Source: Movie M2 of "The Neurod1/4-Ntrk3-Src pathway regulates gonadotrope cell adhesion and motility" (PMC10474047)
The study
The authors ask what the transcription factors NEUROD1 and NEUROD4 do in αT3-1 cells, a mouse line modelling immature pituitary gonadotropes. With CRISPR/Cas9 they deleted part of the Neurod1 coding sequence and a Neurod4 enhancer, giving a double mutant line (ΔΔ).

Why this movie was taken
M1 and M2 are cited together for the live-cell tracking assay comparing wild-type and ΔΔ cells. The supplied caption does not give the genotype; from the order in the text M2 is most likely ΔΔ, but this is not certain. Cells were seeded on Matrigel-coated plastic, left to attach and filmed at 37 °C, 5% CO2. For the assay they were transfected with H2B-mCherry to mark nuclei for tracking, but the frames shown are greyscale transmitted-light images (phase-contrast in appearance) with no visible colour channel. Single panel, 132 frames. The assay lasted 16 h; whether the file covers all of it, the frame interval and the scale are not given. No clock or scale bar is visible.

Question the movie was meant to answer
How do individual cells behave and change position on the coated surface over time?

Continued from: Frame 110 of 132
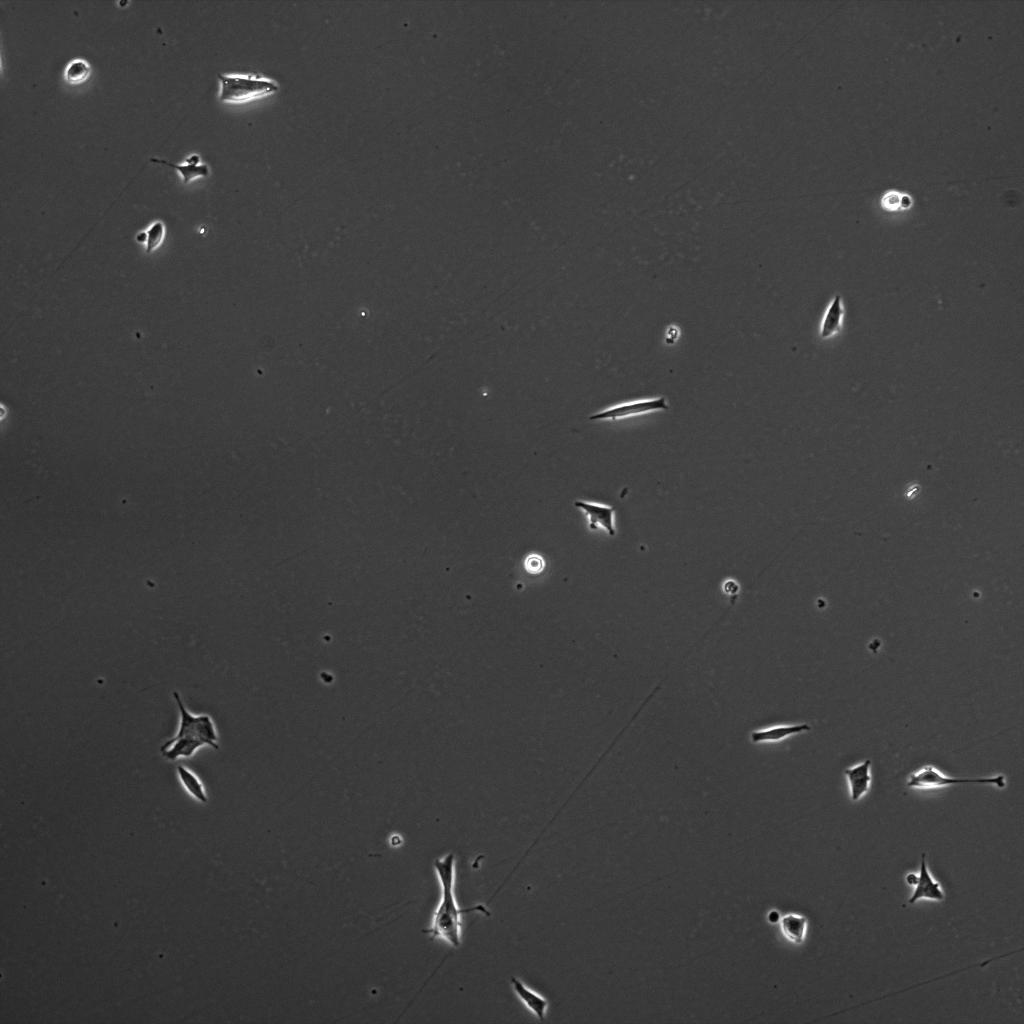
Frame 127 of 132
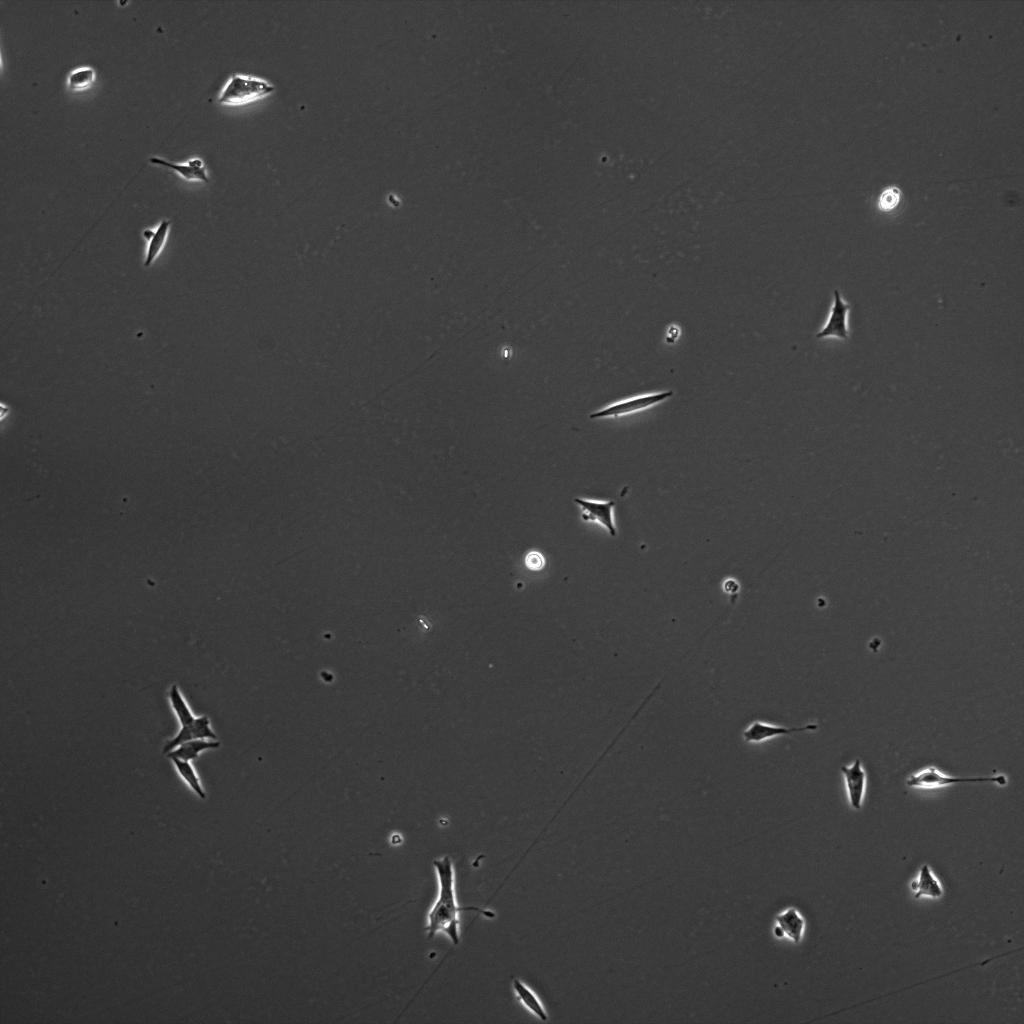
The cells near the end still cycle between gripping and letting go, with little net travel. The spindle in the lower-right group gathers its body at one end and draws the other into a thin tail ending in a small foot, so it gains a clear front and rear. The tailed cell's foot still holds and its body stays put. Probably both cells pull against rear adhesions that turn over slowly.

The lower-left star resolves into an upper cell and one lying across its base, with the neighbouring spindle stretching up to touch them. Nothing rounds here in this interval, so these are probably the two bodies that emerged when the left-edge cell respread much earlier and have shared one outline since: daughters of a completed division, or an older overlapping pair.

The cell right of centre grows a three-cornered base, the recovered cell near the bottom keeps its corners, and the upper-left round cell becomes angular, consistent with new adhesions. The passenger-bearing cell loses its long arm again.

The upper-right rounded cell stays one bright body without respreading, and its dark companion circles onto it. It shows no second daughter, which favours regression of the furrow that appeared earlier.

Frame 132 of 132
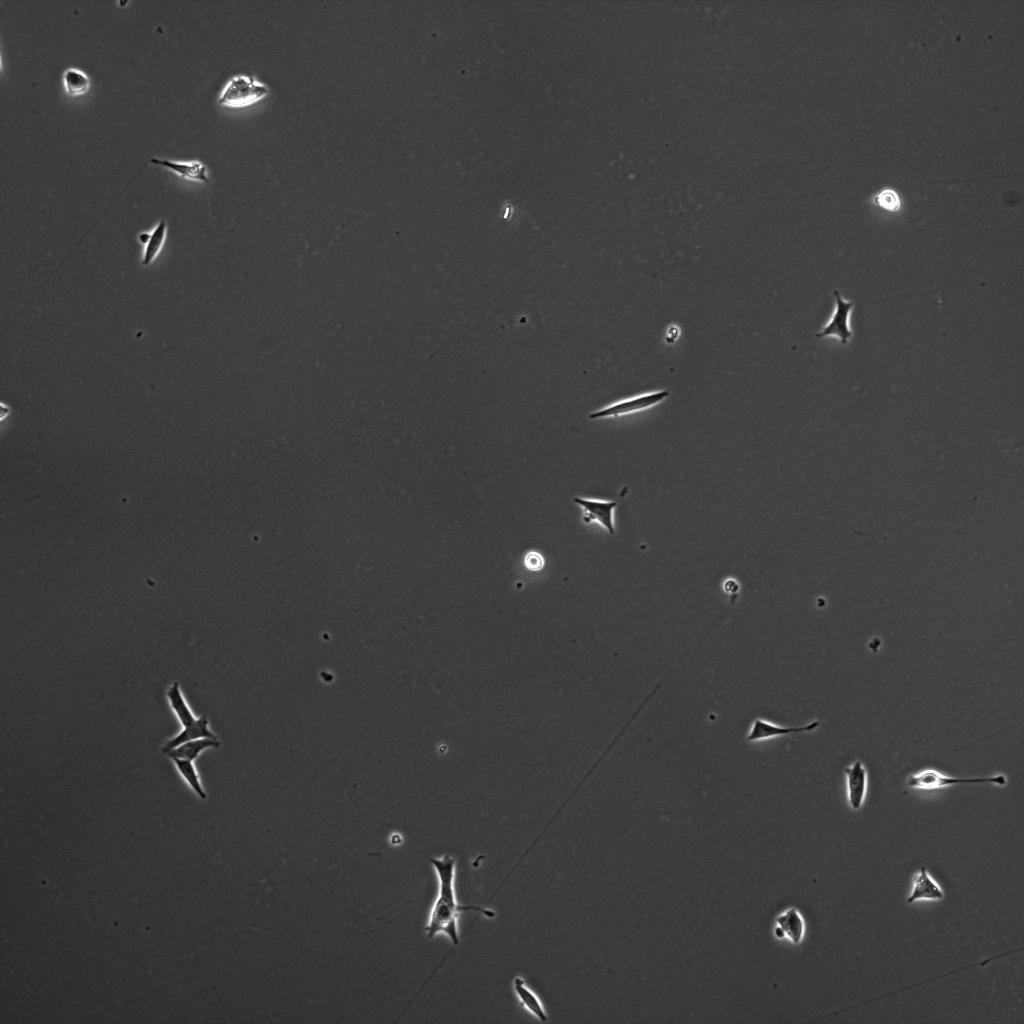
The cells end the film still adjusting their grip, with almost no net travel. The cell right of centre pulls its flank inward between an added corner and its old ones, as expected when a new adhesion takes up cortical tension. The upper-left round cell loses its angles again, so those contacts were short-lived. The lower-right spindle with the thin tail draws its body slightly toward the foot, which holds, while the long-tailed cell barely changes.

The middle ball is still one body. If the file spans 16 h, it has been round for over seven hours, most of that after its brief two-lobed frame, so it has probably left mitosis without dividing and cannot respread; persistent loss of adhesion or slow death are the main alternatives. The upper-right cell also stays round, its companion still at its edge.

Across the movie, cells mostly reshape around persistent anchors. Several rounded, formed two lobes on a similar schedule and closed up again; only the left-edge cell may have divided fully. Whether this reflects loss of NEUROD1/4 needs confirmed genotypes and nuclear tracks. Free bodies jumping between frames should not be counted as migrating cells.

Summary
ΑT3-1 cells hold Matrigel at a few pointed contacts, probably integrin adhesions, while actin extends edges and myosin pulls on the anchors. Movement needs front extension and rear release together, and here these were seldom coupled, so cells reshaped more than they travelled. Times are frame numbers; if the file spans 16 h, each frame is about 7 minutes.

From frame 7, several cells lost their spread shape within one frame. Some only let go and respread (a lower-right spindle, about 40–48; the cell near the bottom, 66–110). Others followed a mitosis-like schedule: the cell above centre (rounds 25, two lobes 34), the middle cell (70, 79), the sphere on the large upper-left cell (88, 97) and the upper-right cell (98, 107) each became two lobes nine frames after rounding and closed up within about three. The left-edge cell (7, elongated at 20) gave two bodies by 23 that stayed together to the end. The cell above centre respread as one spindle; the middle and upper-right cells stayed round. The long-tailed unit kept a foot anchored from about 93 and stalled.

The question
The movie answers the question partly. Individual cells cycle between spindle, star and round forms. The median cell never strayed more than about 0.8 body lengths from its start, with little stage drift. The passenger-bearing cell probably moved furthest, about two lengths between 16 and 132, if its identity was followed correctly through the split near 27. The large upper-left cell advanced between 34 and 83, then lay partly back by 132, so its persistence was low. In Movie M1, the median tracked cell strayed about two body lengths and the furthest more than six. If M1 is wild type and M2 ΔΔ, the mutant cells move less, but genotypes, scale and frame interval are not stated and each movie is one field.

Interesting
1. Two-lobed cells re-merge. In the cell above centre, the ball covered the same area before and after (33, 37), so losing a daughter is unlikely; furrow regression giving a binucleate cell fits best, as in other cells where cytokinesis fails [PMC5412395]. A cell in M1 does the same (rounds 46, two lobes 53–54, one cell from 57), so this is not specific to M2. Timing is clear, nuclear outcome unknown. H2B-mCherry nuclear counts with a membrane dye, and a low-light control for phototoxicity, would test it.

2. The linked lower-right cells are two separate bodies at 16–27 but one at 83 and 132. It could be stable overlap, fusion or engulfment; I am confident of the change, not the cause. Nuclear counts with a membrane dye would separate these.

3. Small bodies stay on some cells and change flank, as on the upper-right and passenger-bearing cells. One source is visible: a drifting body sticks to the upper-left spindle at 13 and moves across it near 49–58. They could be dying cells or fragments, moved by cortical flow or cell rotation. Attachment is sure, identity is not. Annexin V, a membrane dye and surface beads would help.

